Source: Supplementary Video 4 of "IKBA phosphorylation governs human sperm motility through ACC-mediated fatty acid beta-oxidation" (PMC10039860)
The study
The authors test what phosphorylation of IKBA, an inhibitor protein of the NF-κB pathway, does in mature human sperm, which do not transcribe or translate genes. They use Bay117082, an inhibitor of IKBA phosphorylation, and measure swimming by computer-assisted sperm analysis.

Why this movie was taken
It is one of a pair showing living human sperm from a sample with relatively high basal curvilinear velocity (VCL, speed along the actual path), incubated in BWW medium for 10 min with or without Bay117082 (25 µM is the paper's standard dose). The paper's files disagree on which this is: the description of additional files says with Bay117082, the supplementary PDF says without, so the treatment is uncertain. Single panel; sperm appear bright on a dark background; no fluorescent marker is mentioned for the videos. 265 frames, 640 by 368 pixels; no clock or scale bar is visible in the first and last frames, and frame interval and scale are not given.

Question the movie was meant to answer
How do sperm in this sample move, in speed and in shape of path, for comparison with the paired condition?

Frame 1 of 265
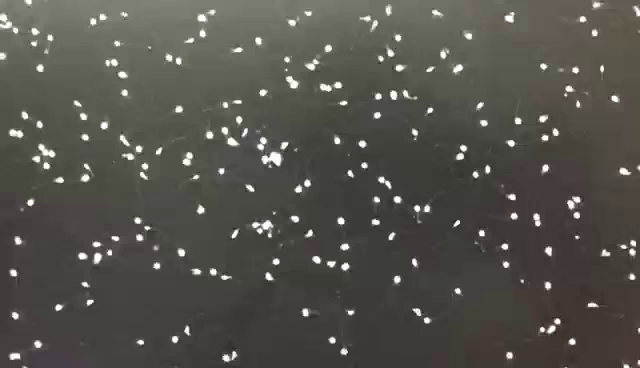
Roughly two hundred mature human sperm lie in BWW medium, mostly as single cells, with heads pointing in many directions. Each cell is a compact head carrying condensed DNA, a mitochondria-rich midpiece and a long flagellum. The dense heads probably scatter most of the light, so they stand out while the thin tails show only as faint threads on some cells. Some heads look round and others narrow, as expected of a flattened head seen face-on or edge-on.

In sperm generally, ATP from glycolysis and mitochondria powers axonemal dyneins, whose sliding of microtubules bends the tail; calcium, cAMP and protein phosphorylation tune the beat. Because these cells do not transcribe or translate genes, any effect of blocking IKBA phosphorylation with Bay117082 must act through proteins already present. The experiment asks whether that changes swimming speed or path shape in a sample with relatively high basal VCL, though whether this clip is treated or control is unresolved.

Two small clusters near the middle hold several heads with smaller particles, perhaps sperm stuck to each other or to debris. A single frame cannot separate swimmers from immotile cells, so motility remains to be seen.

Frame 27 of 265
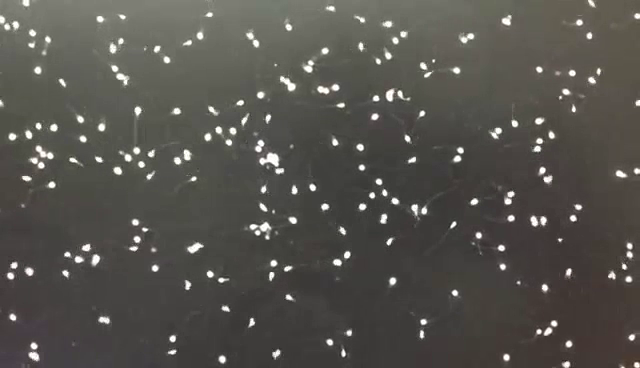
The sample is a mixed population: about a third of the sperm are moving, while roughly two thirds stay within about half a head length of their place. The swimmers move independently and in different directions, so the movement must come from their own flagella, not bulk flow. The non-progressive cells keep their spacing and share only a tiny common shift, probably drift of the fluid or camera.

The moving sperm weave rather than run straight. Each head swings from side to side as it goes, so the path it follows is two to three times longer than its net advance. A typical moving cell gains only about two and a half head lengths by frame 27, and few gain more than five, probably because much of each beat turns the head instead of carrying the cell forward.

Some stationary cells show long tails, such as the one above and to the right of centre, whose tail keeps pointing the same way. They could be immotile or stuck to the glass.

Both clusters stay compact and fixed as swimmers pass nearby, which fits adhesion. Without frame interval or scale, VCL cannot be read in real units, and mixed motility does not settle which treatment this is.

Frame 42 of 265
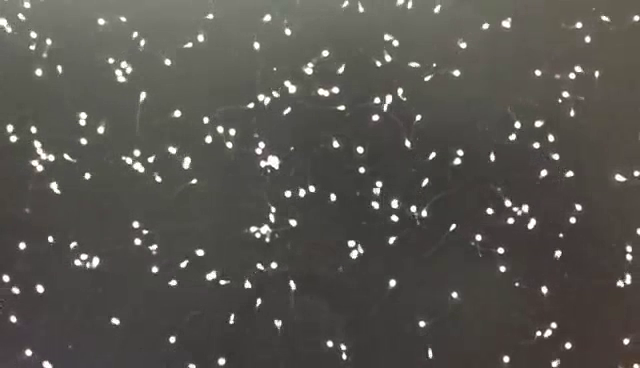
The population remains a mix of still cells and swimmers, and several motile sperm gain little ground. Between the two clusters, a slow pair creeps in the same direction until one head lies almost behind the other. To their right, some heads shift back and forth with little net advance, as if their flagella beat but produce poor progression. If so, their VCL would exceed their straight-line speed, because VCL counts sideways travel.

Below and to the right of the clusters, three heads gather as one swings around toward two slow neighbours. This may be a chance encounter; adhesion would need them to stay together. One sperm beside the upper cluster moves slowly clear, so nearness to a cluster does not mean attachment, while the core holds.

On the left, a long-tailed sperm advances head-first with its flagellum trailing, so a visible tail does not itself mark an immotile cell. The tethered-looking cell above centre still only shares the drift. None of this identifies the treatment.

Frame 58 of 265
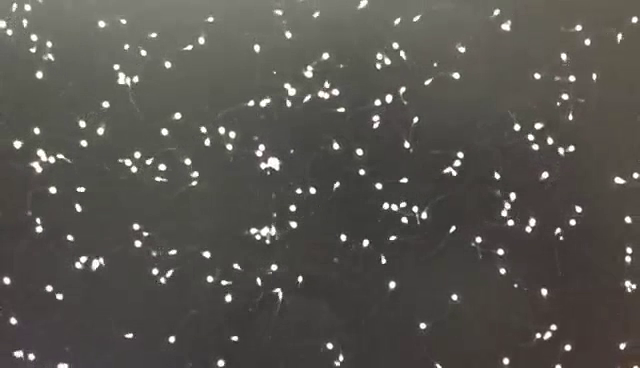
The trio below and to the right of the clusters comes apart, supporting a chance encounter rather than adhesion. The three heads separate within a few frames and by frame 58 lie spread out along a line, probably as each cell follows its own flagellar thrust.

At the lower cluster, the narrow head on its upper side moves inward until it touches the core. It may be pushing against the aggregate or starting to stick; only staying there would separate the two. The upper cluster's core does not change.

Between the clusters, the slow cells still make poor progress. One drops toward the lower cluster, one hardly moves, and the rightmost wavers back and forth before edging away. Its head looks round, then narrow, consistent with a flattened head rolling as the tail beats.

The long-tailed sperm on the left appears to have reached a small group of heads, its flagellum still trailing. Slow, wavering cells alongside free swimmers show varied motility within this sample, which does not reveal the treatment.

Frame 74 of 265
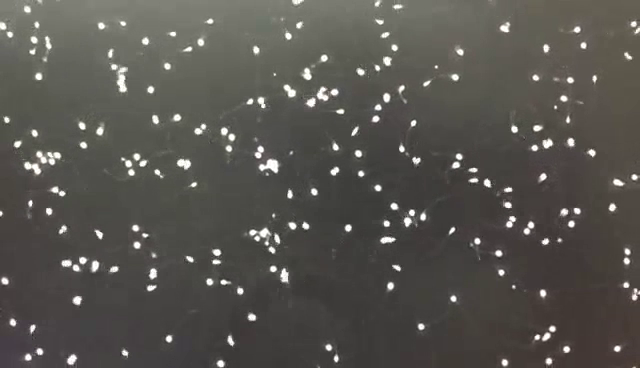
Close neighbours are still moving independently, which argues against widespread adhesion. To the right of the lower cluster, one cell holds still while the cell above it slides around its side and ends up next to it. Between the clusters, another head stays put as its left neighbour wavers back and forth and its right neighbour edges steadily away. So even the slow cells differ: some barely move, some spend their beat on lateral motion and some creep forward.

At the lower cluster, the narrow head does not settle where it touched. Narrow heads shift along the right and lower edge while the core stays fixed, so this is more likely a loosely held or pushing cell than one firmly stuck.

The trio stays apart: its middle member works to the right until it touches a wavering sperm from outside the group, while the other two remain separate. Below the lower cluster, swimmers converge and jostle side by side. Crowding could produce both contacts; tangled flagella are possible in the second. These contacts probably distort path shape briefly, whichever treatment this is.

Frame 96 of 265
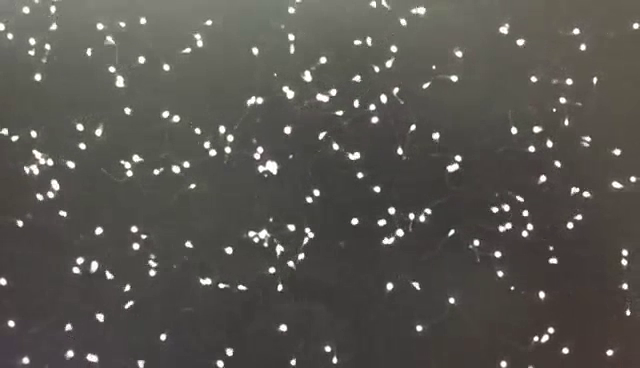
The crowd of swimmers below the lower cluster breaks up, so their contact was probably a collision rather than lasting adhesion or tangled flagella. The heads string out within a few frames and then spread to the right of the cluster, some of them working back upward. A non-motile head beside them holds its place throughout, so its neighbours' flagella, not flow, scatter the group.

At the lower cluster, the narrow head on the right edge edges slowly outward while the core stays fixed, supporting loose contact rather than firm attachment. Above it, one head holds still while its right neighbour swings back and forth with little net gain, probably spending its beat on lateral motion.

Between the clusters, the wavering cell eventually closes on its stationary neighbour and ends beside it, so poor progression is not complete immobility. Elsewhere swimmers keep crossing open fluid, with no obvious population-wide change in motility, and nothing here identifies the treatment.

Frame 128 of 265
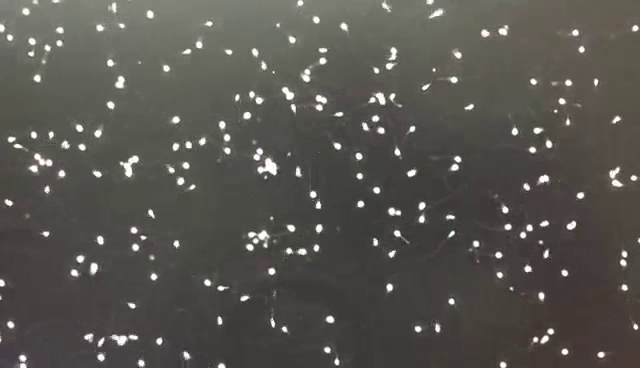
Sperm keep colliding and parting, but one cell at the upper cluster may now be sticking. It swims slowly down toward the core, its advance shortening as it nears, and by frame 128 its head merges with the core's upper edge. This could be adhesion to the aggregate or a cell pressing against an obstacle; only continued contact would favour adhesion.

Between the clusters, a nearly stationary sperm is visited by several swimmers. They crowd it around frame 117, then spread out again within a few frames while it stays close to its place. To the right, two touching heads separate: one swims upward and away while its partner remains. Such brief contacts suggest that most cells are not sticky, and that flagellar thrust is enough to free the motile ones.

At lower left, several heads converge into a row, probably another chance crowd. Vigorous swimmers and non-progressive cells still coexist, with no clear population-wide change.

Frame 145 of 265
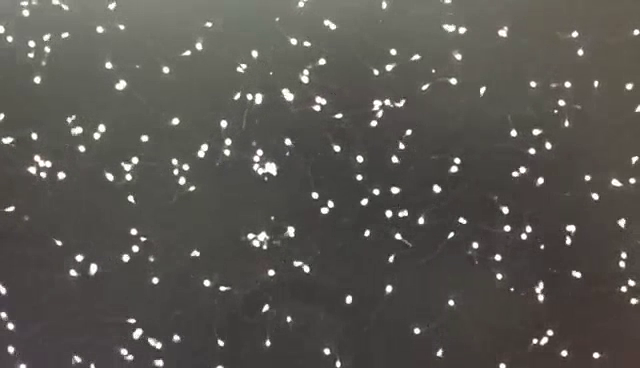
Flagellar beating frees most motile sperm from contact again, while the many non-progressive cells stay in place. The lower-left row spreads into smaller groups, supporting a chance crowd.

The two clusters differ. At the upper one, the newly merged sperm does not stick where it touched: it slides over the top of the core to its left side by about frame 138 and stands out beyond that edge by frame 144, so it was probably pushing past an obstacle. At the lower one, a sperm that crept in from below and to the left overlaps the lowest left head from about frame 139 and is still there at frame 145, which could be early adhesion or the same kind of pushing.

A slow sperm to the right of the upper core swims up and away, its head swinging from side to side as it gains ground. This zigzag lifts VCL above straight-line speed, probably because each beat swings the head as well as pushing it.

Between the clusters, a head with a long tail sways but stays put, which suggests a live cell tethered to the glass. Farther right and above, a knot of heads keeps rearranging, so loose sticking is possible there. Overall motility looks unchanged.

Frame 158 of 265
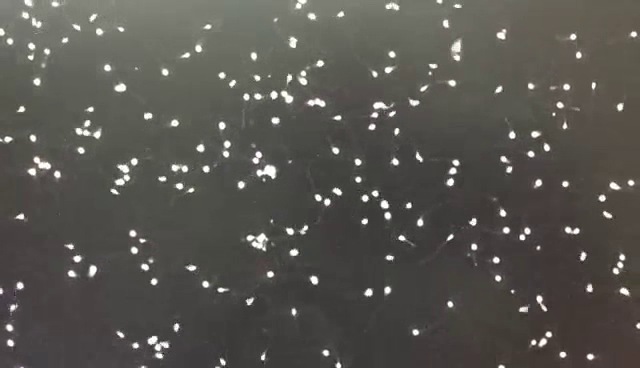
The sperm that had merged with the upper cluster now swims free of it. It clears the left edge of the core around frame 147 and heads away down and to the left, so its contact was passage around an obstacle, not adhesion. At the lower cluster, by contrast, the newcomer works along the underside and is lodged between the lower heads by frame 158, so a lasting attachment or entrapment is more likely there.

Several slow sperm show how side-to-side movement converts into modest progress. To the right of the clusters, one head alternates sides while advancing diagonally until it lies against a stationary neighbour. A second sperm on the upper right of the upper cluster keeps its zigzag, still climbing away. Each beat probably swings the head as it propels the cell, so path length grows faster than net distance; the beat frequency cannot be read from this.

Other cells waver without going anywhere: beside the stationary long-tailed sperm, one of two close neighbours swings back and forth, but the trio stays put. The rearranging knot loses a head on its right, which weakens the case for firm sticking there, whereas the lower-left swimmers bunch together again. Overall motility looks unchanged.

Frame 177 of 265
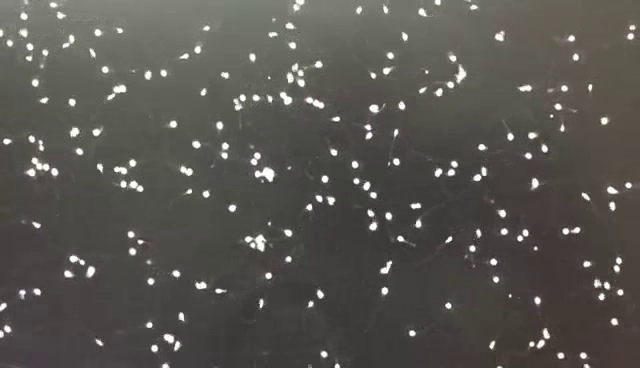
Contacts between sperm keep turning over, each lasting as long as flagellar thrust and anchoring allow. In the group of three to the right of the long-tailed cells, the lowest head swims off to the right, while another sperm zigzags in and ends beside the two heads that stay put. This exchange shows that a similar-looking group need not contain the same cells.

Slow progress is again indirect. Below the long-tailed cells, a head leaves its stationary neighbour and climbs in uneven steps until it touches a wavering sperm. To the right of the clusters, a head resting against a stationary one leaves it and zigzags downward, while the one it touched remains. Contact there was therefore not firm adhesion.

The clusters give both outcomes. The sperm that left the upper one swims on down toward the lower one. The newcomer at the lower cluster, by contrast, comes to rest under the core by about frame 166 and holds there to frame 177, the first cell seen to join a cluster and stay.

The heads of the long-tailed sperm do not advance, consistent with tethering or immotility. The lower-left crowd loosens. Motility remains mixed, without a clear population-wide change.

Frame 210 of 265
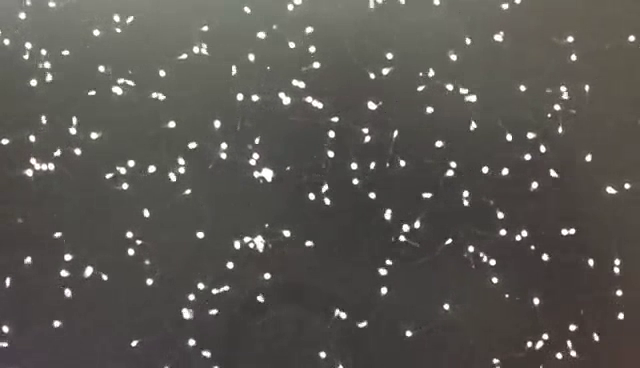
Slow sperm are swimming past anchored ones without sticking, which suggests that crowding here reflects encounters more than adhesion. The sperm that slid off the upper cluster reaches the left edge of the lower one, touches it around frames 199 to 205 and has moved down off it by frame 210. One cell has thus met both clusters and been held by neither.

Below the long-tailed cells, a slow swimmer climbs to the head of a tethered-looking sperm, overlaps it around frame 205 and then emerges on its far side, while that sperm barely shifts. To the right of the clusters, another cell zigzags upward past a stationary neighbour, and a wavering sperm gains height between heads that hold still. In both, much of the beat probably goes into side-to-side motion, so path length outruns net progress.

One contact lasts longer: a creeping sperm reaches a stationary head by about frame 199 and remains against it at frame 210, though this is too brief to distinguish sticking from pushing. Above and to the right, a crowd packs together around frame 199, then spreads out. Both cluster cores persist, and the mix of swimmers and non-progressive cells shows no clear change.

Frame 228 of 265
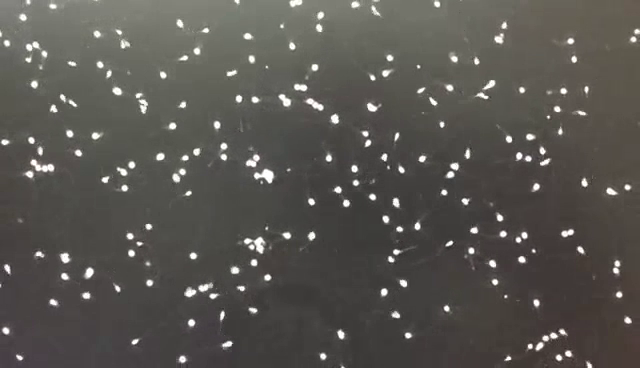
Mobile sperm keep leaving one neighbour and meeting another, while anchored cells hold their places. To the right of the clusters, a touching pair comes apart: the lower cell swims steadily downward, rocking from side to side, while its partner wavers near where it began. Just above, two neighbouring sperm head opposite ways. One reaches a pair that stays put, overlapping it by frame 228, and the other zigzags up beside a stationary head. Each cell is therefore following its own flagellar thrust.

At the upper cluster, a sperm comes down onto the two heads above the core around frame 219 and has worked round to their left side by frame 228, so it is sliding along them rather than stopping at first touch.

One sperm with a visible tail now swings its head through about two head lengths, while the far end of the tail hardly moves. That probably means it is caught by its tail and pivots there, so a tethered cell need not be motionless.

Higher up, two narrow heads travel together upward and to the right, changing their arrangement; loose attachment or parallel swimming could explain this. Both cluster cores persist, without an obvious population-wide change in motility.

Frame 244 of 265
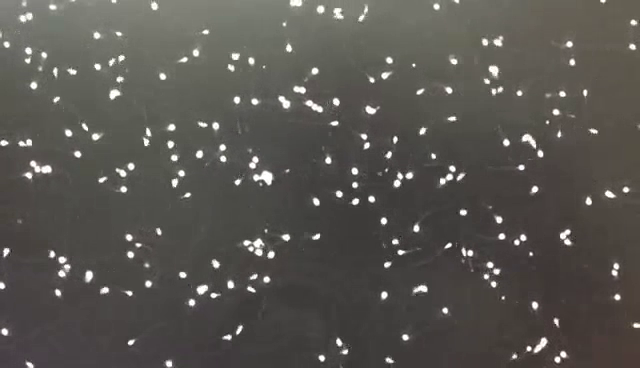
Slow sperm are gathering around resting neighbours, while flagellar thrust still pulls other contacts apart. To the right of the clusters, a wavering head climbs in small steps until it touches a stationary head above, while the sperm below it edges downward toward a tethered long-tailed cell. Nearby, one sperm zigzags upward and a narrow-headed one wavers down, both converging on the same resting pair. Their opposite approaches fit individual propulsion rather than drift.

Lower down, a creeping sperm reaches a stationary head around frame 239, overlaps it and ends against its other side. It does not stop at first touch, so sliding past is more likely than immediate adhesion. Another cell steadily joins a resting pair farther right. Such small groups may form simply because immobile sperm are obstacles, although brief stickiness remains possible.

The clusters shed their visitors too. The sperm at the heads above the upper core comes free by about frame 234 and swims down past the core's left side. Another touches the underside of the lower cluster near frame 238 and is off it, to the right, by frame 244. Neighbouring long-tailed sperm keep their positions, both cluster cores persist, and the mix of swimmers and non-progressive cells looks unchanged.

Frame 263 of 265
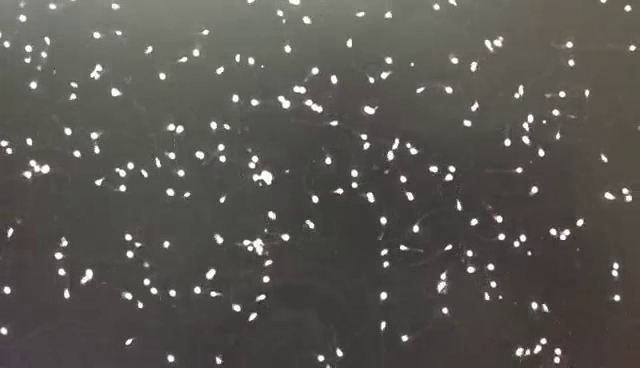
The sperm are still powering their own separate paths, and contact still rarely holds them. Below and to the left of the lower cluster, a swimmer comes down onto a stationary cell, touches it around frames 250 to 253 and then slips past. Beside them an elongated head, perhaps two cells overlapping, climbs away from another resting head, while a third cell travels left and ends beside a fourth. The sperm that touched the lower cluster's underside rounds its right side and swims off above it by about frame 260. Resting sperm and clusters seem to act mostly as obstacles.

Left of the upper cluster, one head swings repeatedly beside a still, narrow-headed neighbour with no lasting advance, so its path grows while net distance does not. By contrast, a cell below that cluster wavers yet makes steady downward progress. Two narrow heads higher up descend side by side, shifting against each other, which fits parallel swimming or loose attachment.

As the clip ends, vigorous, wavering and anchored sperm coexist and both cluster cores persist, the lower one still holding the cell that lodged beneath it. About a third of the sperm are still moving, with the same weaving paths as at the start, so there is no population-wide slowing or recovery. The treatment is still unresolved.

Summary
Mature human sperm drive themselves with a flagellum. In sperm generally, axonemal dyneins use ATP to bend it, and existing proteins and their phosphorylation tune the beat. Here rather more than two hundred heads form a mixed population: about two thirds stay in place, sharing only a slow drift, while about a third move on their own headings, so flagella rather than flow scatter the swimmers. Most swimmers weave. Their heads swing from side to side, and net advance is typically only about 0.37 of the path followed, so a moving cell gains about two and a half head lengths in 23 frames. Most contacts are brief: a trio seen at frame 42 is spread out by frame 58, and swimmers slip past resting cells around frames 205 and 250 to 253. One sperm merges with the upper cluster at frame 128, slides round it, leaves by frame 147, then brushes the lower cluster around frames 199 to 205 and leaves that too. Another lodges under the lower cluster from about frame 139 and stays to the end. The moving fraction, speed per frame and path shape hold steady throughout.

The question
The movie answers the question for path shape and for relative speed. Among moving cells the median ratio of straight-line to curvilinear distance is about 0.37 here and 0.59 in the paired Video 3. For cells that clearly progress it is 0.42 against 0.72. Speed along the path is similar in those progressing cells, about 0.36 and 0.38 head lengths per frame, but the best tenth of movers gain at least about 4 head lengths in 23 frames here and nearly 9 in Video 3. So this sample moves about as fast along its path but gets less far. VCL in real units still needs scale and frame interval, and an unequal frame interval could alter the ratios.

The supplement reports that Bay117082 shifts such sperm from forward to curvilinear movement without a significant rise in VCL. This movie is the more curvilinear of its pair, and Video 2 is likewise less straight than Video 1. Both favour the file descriptions that label Videos 2 and 4 as treated. That is an inference from the expected effect, with one movie per condition, so it cannot also serve as proof of the effect or of a role for IKBA phosphorylation.

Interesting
First, some non-progressive sperm have working motors. Around frames 210 to 228 a head swings while the far end of its tail hardly moves, probably a live cell caught by its tail. I am fairly confident of the pivoting, less of the attachment. High-speed imaging on non-stick glass, with a viability stain, would separate tethered, weak and dead cells.

Second, the clusters persist but hold few visitors: three closely followed swimmers touch one or both and leave, while one stays under the lower cluster for about 125 frames. Adhesion may depend on cell state, debris, seminal proteins or simply the angle of approach. The persistence is clear; the cause is unknown. Viability and acrosome staining, and washing or filtering the sample, could test this.

Third, the swimmers lose distance by weaving while speed along the path is little changed. A wider or more asymmetric flagellar beat could do this, but the flagella are too faint to tell. High-speed imaging of single flagella before and after adding the inhibitor to the same cells, with the treatment blinded, would show whether beat amplitude or asymmetry changes. I am confident of the weaving and low in confidence about its cause.

